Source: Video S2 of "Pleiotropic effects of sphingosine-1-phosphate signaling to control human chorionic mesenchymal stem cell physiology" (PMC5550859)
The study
The authors isolate mesenchymal stem cells from the chorionic membrane of human full-term placentas (CMSCs), ask which S1P receptors and signalling pathways they have, and test what S1P does to their growth, survival, differentiation and motility.

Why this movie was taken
It belongs to the wound-healing (scratch) assay. A confluent CMSC monolayer was scratched with a pipette tip and then kept in medium with 0.3% fetal calf serum, with or without S1P; the assay was scored at 24 h. The legend lists A as untreated and B as S1P-treated. File order suggests this is B, but nothing in the frames confirms it, so the treatment is unsure. S1P dose is not given for the movie. Single greyscale view; no fluorescent marker is mentioned. 51 frames; frame interval and scale are not stated.

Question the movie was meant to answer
How do the cells around the scratch behave over time, and does the open area change?

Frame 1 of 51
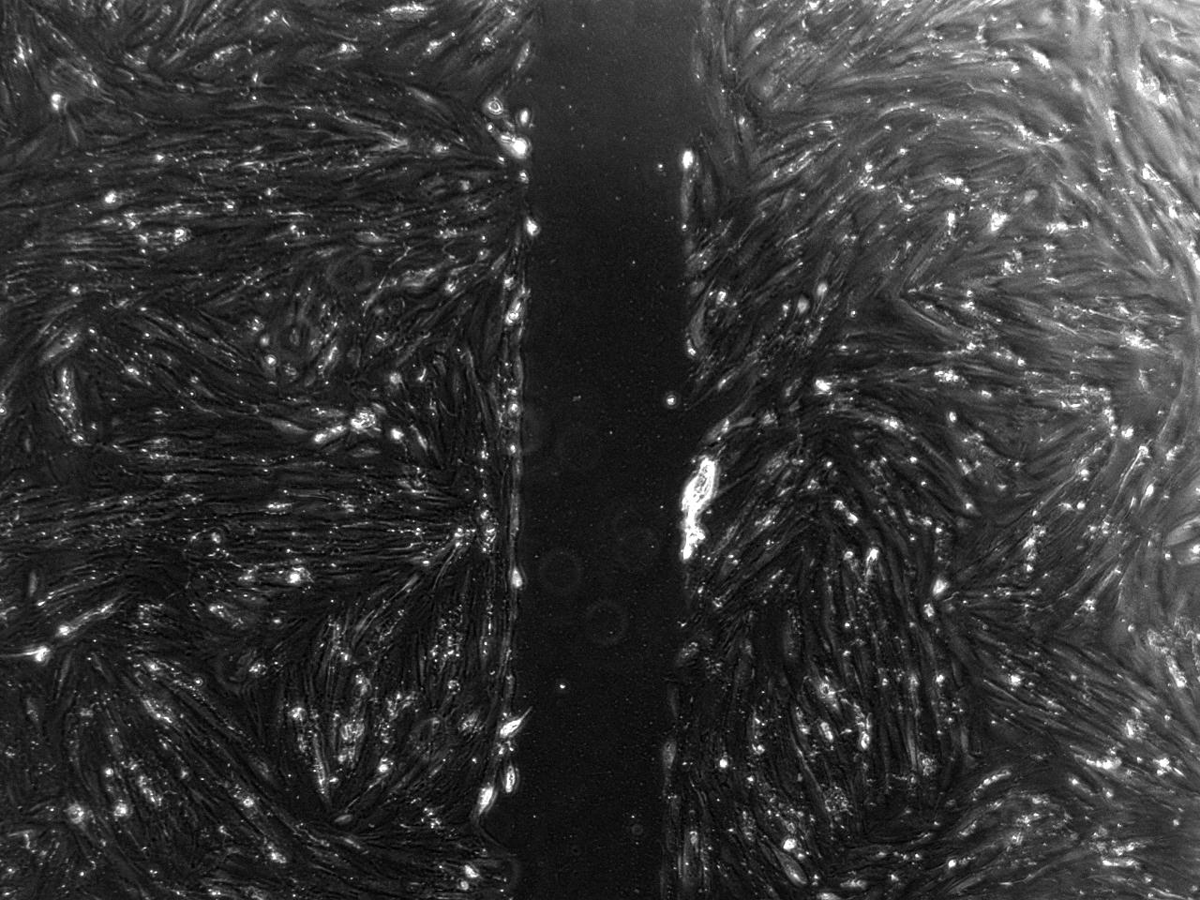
Chorionic mesenchymal stem cells form a confluent sheet here that has just lost a strip of cells, and its new margins have barely begun to respond. The cells are long, thin spindles that line up with their neighbours, so the sheet is a patchwork of swirling domains that meet at angles, as crowded fibroblast-like cells typically do. Mesenchymal cells hold each other more loosely than epithelial cells, so they would be expected to enter the gap largely as individuals or streams, each extending a Rac- and actin-driven protrusion, gripping the matrix and contracting its rear through Rho and myosin.

The experiment asks whether S1P changes that. In other cells its G-protein-coupled receptors can push either way: S1PR1 through Gi usually favours Rac and migration, while S1PR2 through G12/13 often favours Rho and restraint. Whether S1P is present here is uncertain. The low serum should limit division, so early closure would mostly report motility.

At this moment the gap is essentially free of cells and its borders are nearly straight, with few protrusions crossing them. Rounded, refractile cells and a bright clump on one margin are probably cells damaged or peeled back by the tip. Behind them, the spindles remain spread and attached, in many places not yet oriented toward the gap.

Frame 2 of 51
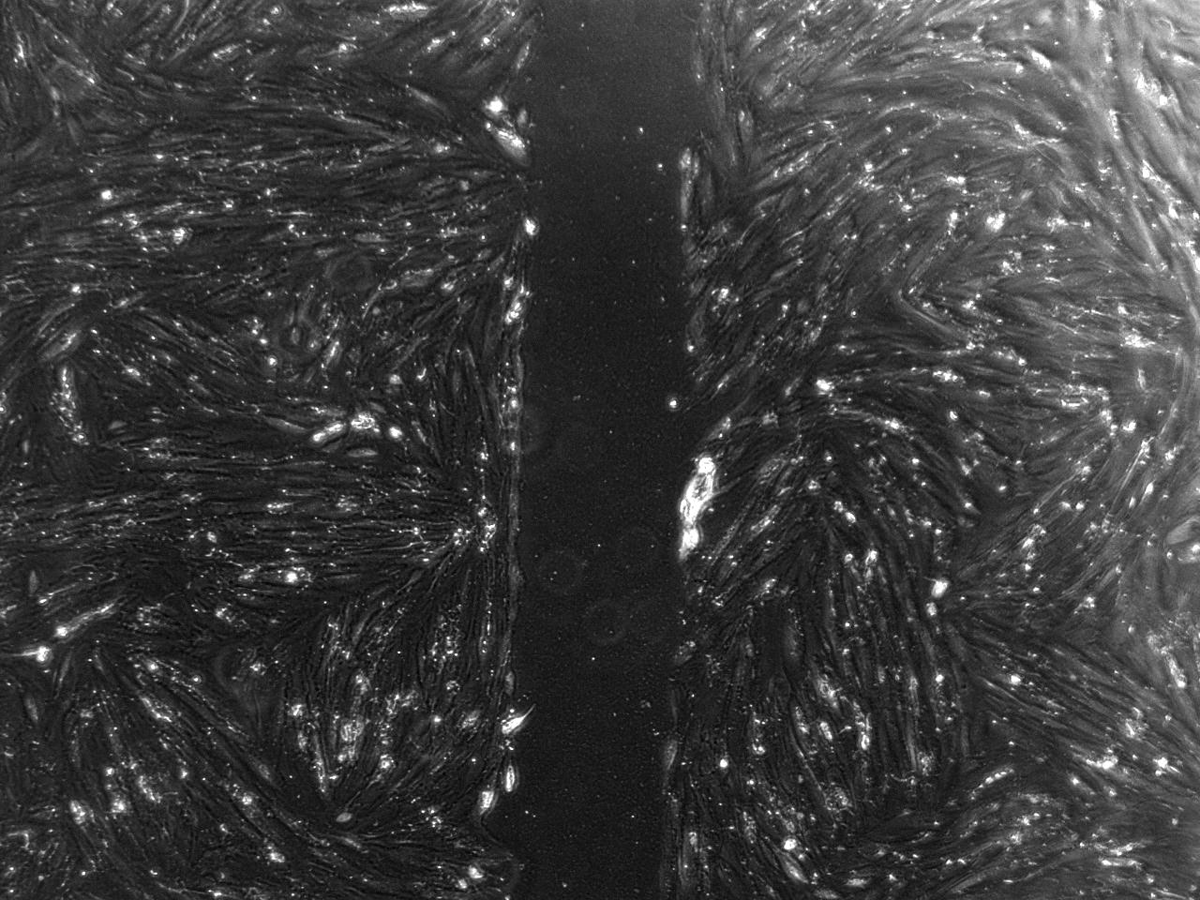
The sheet has not yet begun to close the wound: both margins sit where they were, and no cell body has crossed into the gap. The spindles behind them keep their swirling domains, so any preparation for migration, such as Rac-driven protrusion, new adhesions or turning toward the opening, is still too small or too early to see here. Without a known frame interval, this lag says nothing about speed or about S1P.

What changes is the population of loosely held, rounded cells. Several refractile bodies along the margins and over the sheet on both sides have dimmed or disappeared, and the bright clump on one margin has become slightly more compact. Some were probably damaged cells or fragments that drifted off; others, such as the one on the margin above the clump, may have flattened back down as integrin contacts re-formed. One step cannot separate these. The intact spindles beside them stay spread and attached, so the damage looks confined to scattered cells.

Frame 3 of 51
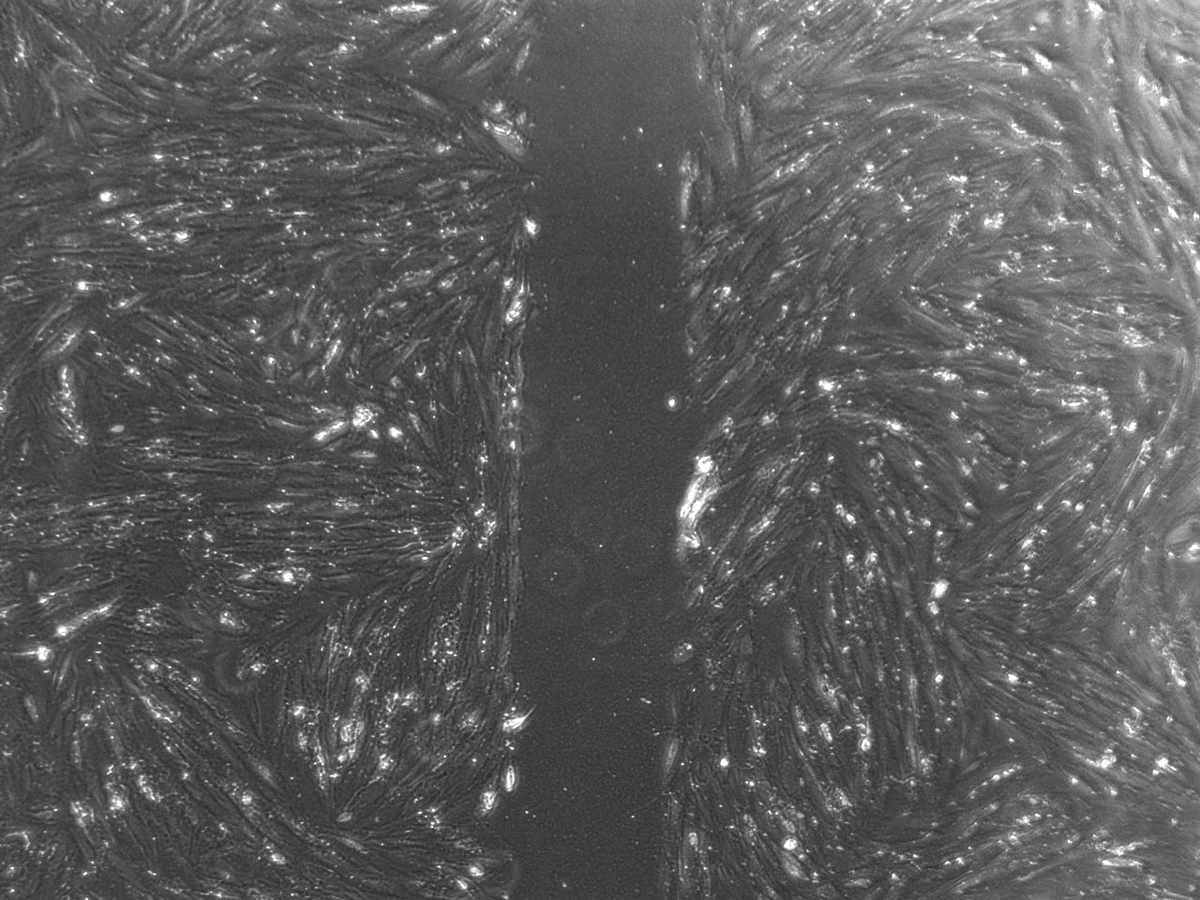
The sheet is still in its lag before closing the gap: the two margins face each other across the same cell-free strip, and no spindle has sent a body or clear protrusion into it. The whole field is paler, gap included, so that is illumination rather than a cell response.

Some rounded cells do seem to be settling. The refractile clump on the margin has lost some of its glare, especially at its lower end, and now looks more drawn out along the edge. A bright cell on the opposite margin, near the top, has also dulled in place. Losing refractility without leaving fits cells flattening as integrin contacts and actin spread them again, though a slight focus change could contribute.

Deep in the sheet, the swirling domains and their sharp bend persist while small bright granules shift within and along the spindles. These are probably vesicles or surface debris; their movement shows no shared bias toward the wound.

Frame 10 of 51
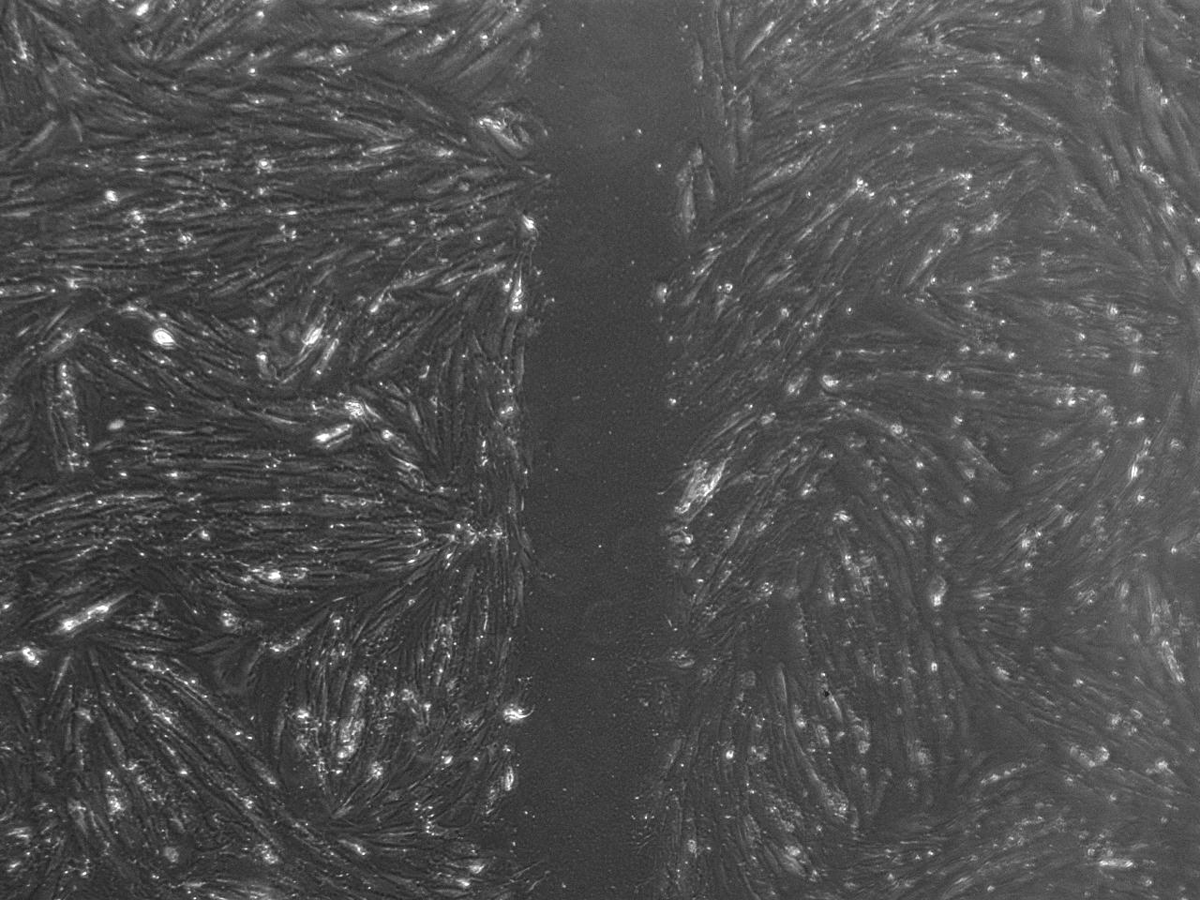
The sheet is starting to leave its lag: both margins become uneven and the gap narrows slightly, most clearly on the side with the bright clump, where short, thin processes now reach past the old edge. The body of the sheet is still behind the margins, so this is probably edge cells extending Rac- and actin-driven protrusions and gripping the exposed surface before they pull themselves in. The advance is patchy, as expected of loosely coupled mesenchymal cells.

The clump dims steadily, resolves into elongated cells and tilts into line with the spindles behind it, while fine processes appear below it. That supports re-spreading and makes my first guess of damage less likely for at least some of these cells.

Within the sheet, several cells, on both sides of the gap, pull in their spindle shape, become bright spheres for a frame or two, and then flatten again. In at least two, the sphere turns into a touching pair before flattening, which is the sequence of mitotic rounding and cytokinesis, so some cells are dividing despite the low serum. One more has just rounded on the far side. The swirling domains remain, so reorientation has not spread deep.

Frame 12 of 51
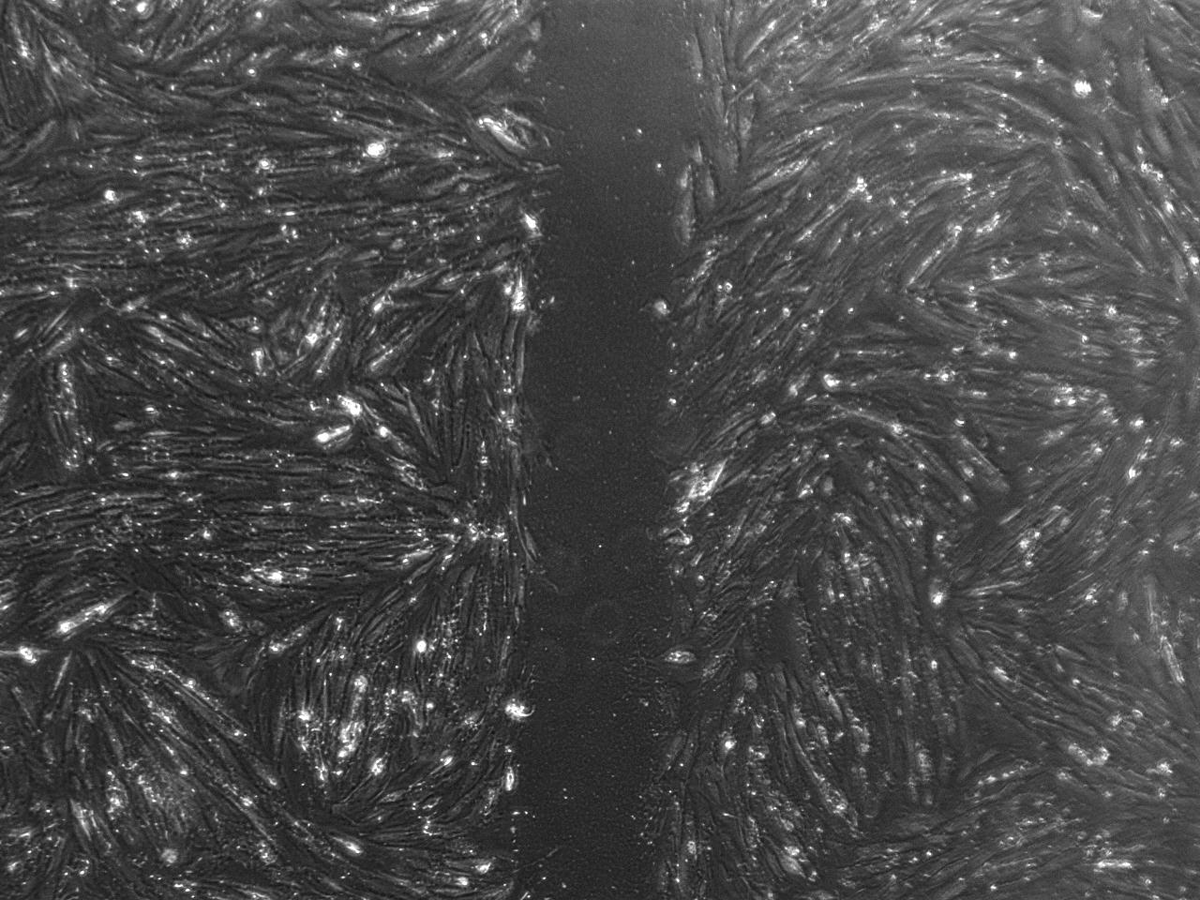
Edge cells on both margins are now probing the bare surface, but their bodies have hardly moved, so this is still mostly protrusion rather than crawling. On the margin opposite the clump, where spindles lie along the edge, fine processes lengthen into the gap and one spindle leans outward, probably turning its Rac-driven front toward free space and away from neighbours that inhibit protrusion by contact. Below the clump, a spindle lying across the margin becomes compact and bright, with faint processes ahead of it. It brightens much more than the sheet around it, so it is probably thickening, perhaps as it pulls against new adhesions.

Deep in the sheet opposite the clump, the cell that had just rounded splits into two elongated bodies lying end to end along the local spindle axis and dims back among its neighbours, so this rounding was a division. Cells that keep their retraction fibres often divide along their former long axis in this way [PMC7521479]. Other cells round up on both sides meanwhile. The swirling domains hold their orientation, so the migratory response remains local to the edge.

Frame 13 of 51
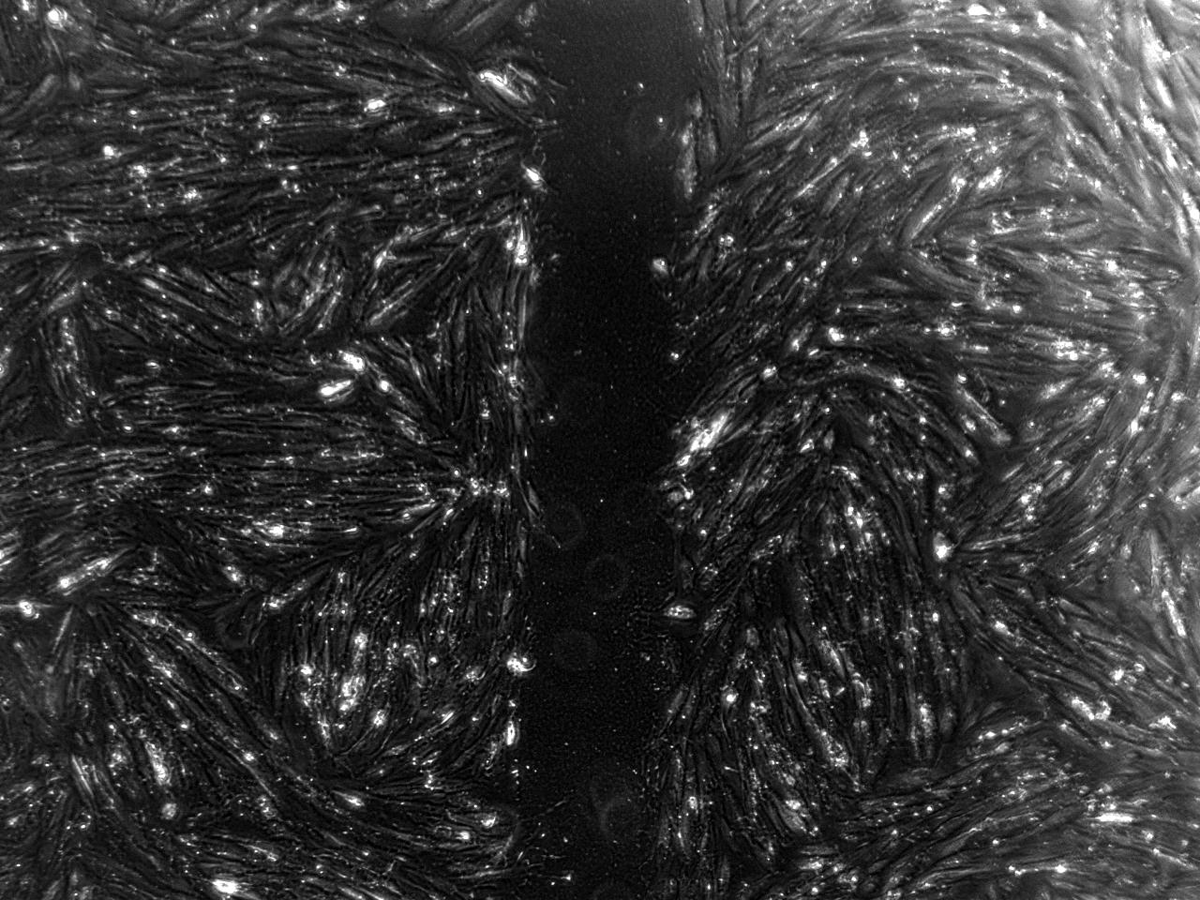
The sheet holds its position over this step: edge cells keep probing, but neither margin measurably advances. Cells on both banks, and debris on the bare surface, are displaced together along the wound while the gap stays about as wide. That is a shift of the culture under the lens, not collective migration, and the stronger contrast and uneven glare are also optical, so the sharper processes cannot be read as new protrusion or contraction.

Matched cell by cell, the clump's spindles and the cell lying across the margin below it remain anchored at the edge, and the sharp bend deep in the sheet is intact. Their adhesions and neighbour alignment therefore still hold. A few rounded cells, including one far behind the clump's margin, appear to lose their glare, which fits re-spreading, the end of mitosis or detachment. The edge cell below the clump stays compact and brighter than the sheet around it even allowing for the contrast, so its thickening persists.

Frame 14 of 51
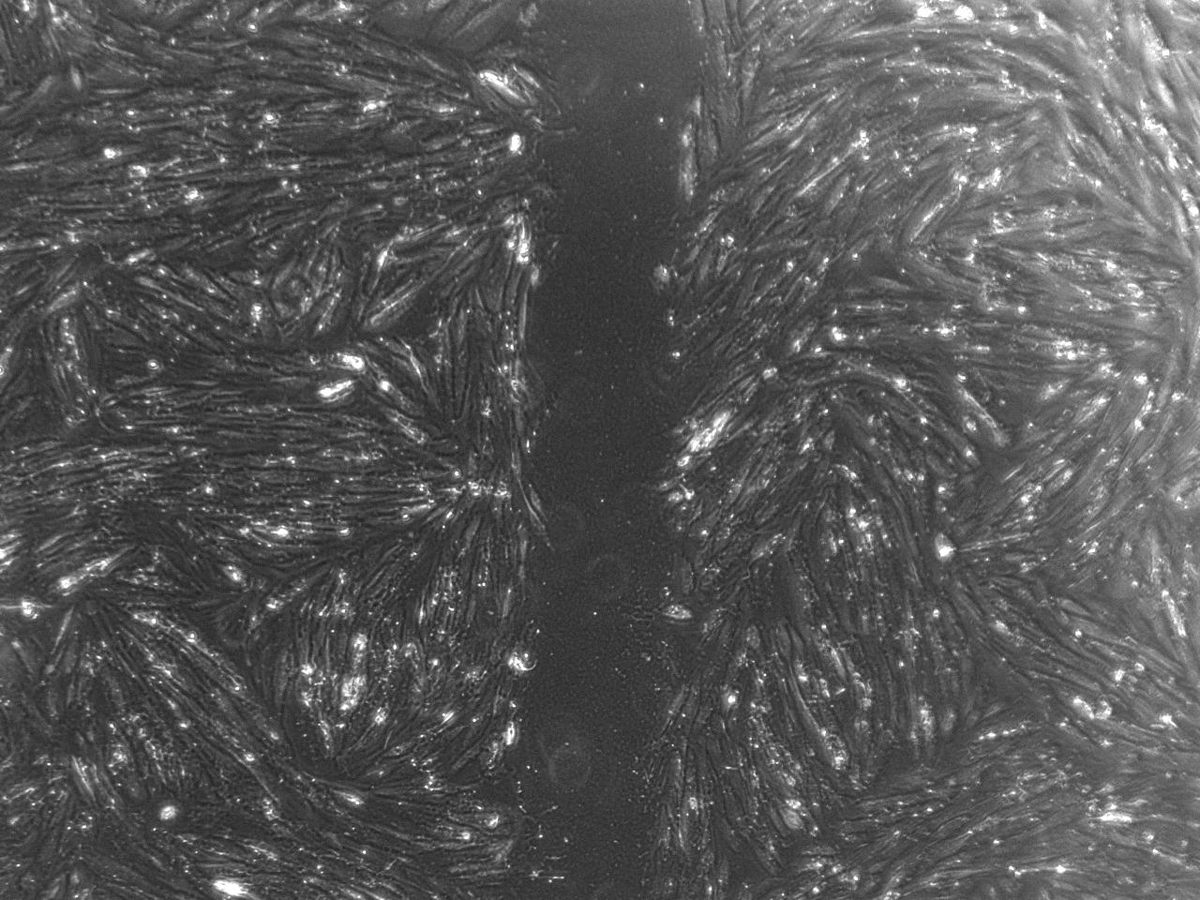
The sheet still holds its position: edge cells keep probing the gap, but their bodies have not advanced and the gap is about as wide as before. On the margin opposite the clump, the outward-leaning spindle keeps its thin tip angled into free space and may reach slightly farther. Just below the clump, a short process also points into the gap. Both fit Rac-driven protrusions testing for grip before myosin pulls the rear forward, though the paler image limits comparison of such fine tips.

Shape changes are confined to single cells. Deep behind the margin opposite the clump, near the lower end of the sheet, one cell becomes a compact, bright sphere, consistent with mitotic rounding or loosening adhesion; no daughter pair shows. Near the top of that margin, one bright edge cell is gone and an oval one appears just behind it, possibly the same loosely held cell displaced. On the clump's side, the deep spindles keep their bends and alignment, so reorientation has not spread inward.

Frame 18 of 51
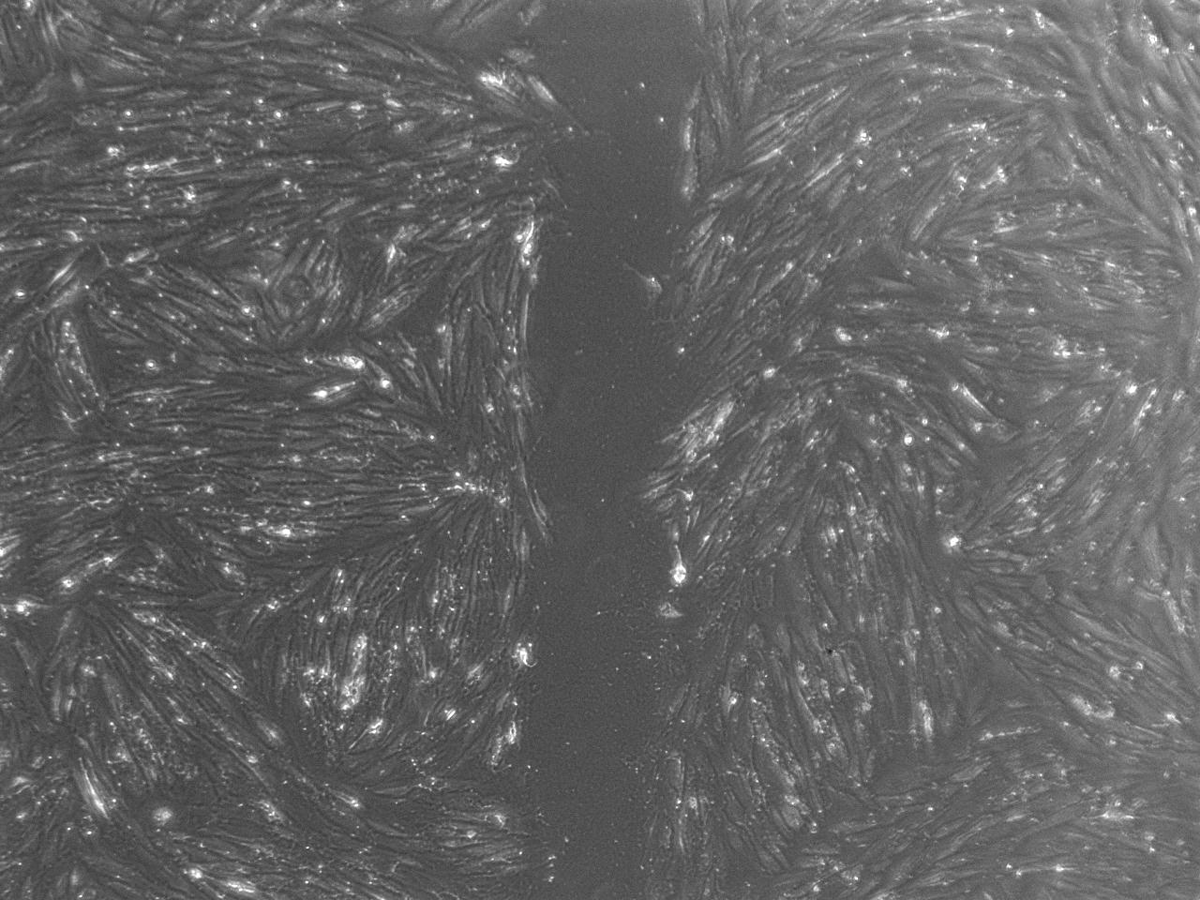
Edge cells are moving from probing into the first real entry to the gap, still one by one. On the clump's margin, well above the clump, a compact edge cell has moved off the border and sends a thin, pointed process ahead, so a front is probably gripping while the body follows. The clump's lower spindles now fan slightly farther out. Near the top of the opposite margin, slender processes reach clearly beyond the old edge. Bodies behind these tips have advanced little, so the gap narrows only locally.

Below the clump, a flat edge cell abruptly becomes bright and round with a thin strand trailing up the margin. Such a strand fits a retraction fibre left as a cell rounds for mitosis, though simple contraction could also do it; no daughters show yet. The bright cell just beneath it has shortened into a triangle.

Deep in the sheet, divisions continue: on both sides of the gap several cells round for a frame or two and then become pairs, and near the lower end, opposite the clump, one elongates and separates into two bright bodies. The earlier sphere on that side and the one behind the clump stay undivided, so not every rounded cell is dividing. The bends persist, so reorientation remains at the edge; the general loss of glare is optical.

